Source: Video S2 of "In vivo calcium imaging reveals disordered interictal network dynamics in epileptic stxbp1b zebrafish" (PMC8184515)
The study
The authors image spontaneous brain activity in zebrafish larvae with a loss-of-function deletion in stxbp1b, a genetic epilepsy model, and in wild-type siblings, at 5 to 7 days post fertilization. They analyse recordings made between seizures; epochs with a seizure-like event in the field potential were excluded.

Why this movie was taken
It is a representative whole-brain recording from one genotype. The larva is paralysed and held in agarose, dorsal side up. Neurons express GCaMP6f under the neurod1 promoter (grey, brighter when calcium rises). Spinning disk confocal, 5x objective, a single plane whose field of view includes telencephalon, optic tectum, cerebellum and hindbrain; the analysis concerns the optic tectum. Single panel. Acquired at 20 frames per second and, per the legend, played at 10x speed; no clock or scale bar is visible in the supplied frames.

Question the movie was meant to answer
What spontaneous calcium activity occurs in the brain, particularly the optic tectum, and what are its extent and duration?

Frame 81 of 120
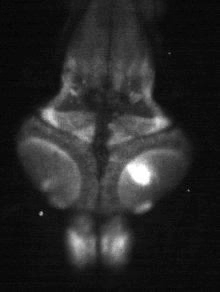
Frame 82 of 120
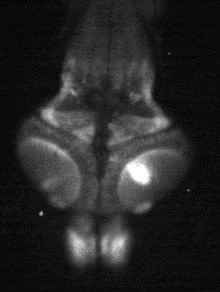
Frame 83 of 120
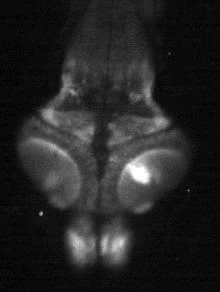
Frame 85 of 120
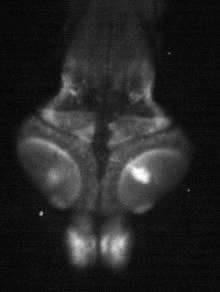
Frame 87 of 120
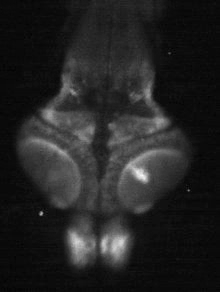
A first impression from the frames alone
A thin deep band lights on both sides of the midline and fades slowly, unlike the focal bursts. Frames: during the brain-wide event the caudal neuropil margin brightens in both tectal halves, strengthens at 82 and stays above its earlier level through the late 80s. The opposite half has no large focus, so scattered light from the main burst is a poor explanation there. Inference: the band may be a separate deep-layer signal, such as non-retinal afferents, motor-related feedback or local periventricular processes, that reaches both tecta together. Its extended, paired geometry differs from the compact patches, so two kinds of tectal activity may coexist.

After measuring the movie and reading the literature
Deep tectal layer lights up on both sides
In one brain-wide burst in one epileptic zebrafish larva, a thin strip at the deepest edge of the visual midbrain lit up on both sides as the hindbrain did, and took seconds to fade; it is not stray light, but which nerve fibres carry it is not settled.

What could not be tested comes first: this is one event in one mutant larva, with no compartment-specific label, no motor recording and about half a second between frames. The cause of the signal is therefore inferred.

The tectal neuropil is layered. Its deepest layer, against the periventricular cell bodies, holds outgoing axons of tectal neurons and inputs from cerebellum, hypothalamus and the opposite tectum. The question was whether a thin band there lights on both sides as a separate signal.

It does, once. At frame 80 a large focus ignites in one tectum. One frame later hindbrain and cerebellum rise, and a narrow strip brightens at the neuropil-cell border in both halves. It is 7-9 pixels wide, covers part of the rim, and on the left reaches about 0.45 dF/F, twice its flanks. Rim excess is 30 and 17 standard deviations above earlier frames. It is stronger on the left.

Stray light does not explain it: at frame 80 the focus was bright and clipped but the rim had no excess, and none of four other foci gave a band. Nothing drifted.

The fade is slow, about 5 s left and 3 s right, against about 1 s for ordinary tectal bursts and 1-2 s for hindbrain. The main focus and telencephalon are slow too, so this is not unique to the band.

Local output neurites are my leading reading, at about 45%. In wild-type larvae this layer, packed with projection-neuron axons, is active just before spontaneous swims (PMC10667368), and spots in the cell layer beside both bands are co-active. But on the left all eight spots peak after the band and fade more slowly. That fits slow somata, or cells driven by incoming axons. Cerebellar axons blanket this layer and are a serious alternative, although the cerebellar signal ends much sooner.

It does not repeat. None of three wild-type hindbrain episodes has a band; they are weaker, but proportional scaling should still have been detectable. The 20x movies show none by eye. Mutant specificity is untested.

The source paper plots part of it. All eight events in Figure 2B match this movie, identifying the 6 dpf mutant, and Figure 2D shows the strip on one side as an unremarked cascade. I found no mention of its layer, its partner or the hindbrain event in the passages read.

Verdict: a real laminar signal, correctly seen. Motor-linked activity in this layer is already known; what is new is one paired, seconds-long example.

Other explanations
1) Non-retinal afferents to the deep layer, about 35%. For: cerebellar output terminals blanket this layer (PMC3612595), hindbrain and cerebellum rise in the same frame, and later-peaking left cells could be their targets. Against: cerebellum and hindbrain fade in 2-4 frames, band in 7-11; no band in 3 of 3 wild-type cerebellar/hindbrain episodes. Hypothalamic or intertectal axons also end here; intertectal neurons showed no modulation at hunting saccades.
2) Retinal axons, about 6%: the layer is retinorecipient, but bilateral onset together with hindbrain is not a natural retinal pattern; untested.
3) Glial or other slow non-neuronal calcium, about 6%: slow decay; against, neurod1 promoter, onset within a frame and thin lamina.
4) Brightest tissue scaling with a diffuse rise, about 4%: dF/F is about twice the flanks and only part of the rim responds.
5) Scattered light, about 3% (left band; it does contaminate the medial right rim): no band at frame 80 or with 4 of 4 other foci.
6) Movement or focus shift, about 1%: drift at most 0.15 px; axial shift not measured directly.

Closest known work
Nearest: PMC10667368 (opened). Same: activity in the deepest 20% of tectal neuropil (SAC) tied to spontaneous fictive swims, peaking just before onset, read as premotor output. Different: not this mutant, a central strip of one neuropil, no seconds-long paired band. What is left as new: one example of both tecta's deep margin staying active for seconds with a brain-wide event in an stxbp1b mutant.
PMC8184515 (source, opened): one side of the band binarised in Fig 2D, uninterpreted.
PMC3612595 (opened): cerebellar terminals in deep tectal neuropil; anatomy only.
PMC6884480 (opened): intertectal neurons arborise in deep layers of both tecta; visual, GABAergic.
PMC5777135 (opened): hypothalamic axons in SAC/SPV.
PMC4386024 (opened): premotor tectal assemblies, one hemisphere at a time.
PMC6424556 (opened): same laboratory; PTZ seizures recruit all major regions; neuropil is one region in the passages read.

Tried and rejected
Scattered light, diffuse scaling, drift: tested and rejected as main causes. Ratios to the focus not used because it clips. Band-only-with-hindbrain test failed: no other mutant hindbrain signal in frames 1-78 exceeded +1.7 grey levels, against 14-17 at frame 81. My earlier statement that periventricular spots simply switch on and fade with the band was too strong: left spots lag it, 8 of 8. Region traces in checks were empty from an indexing error and redone in a check.

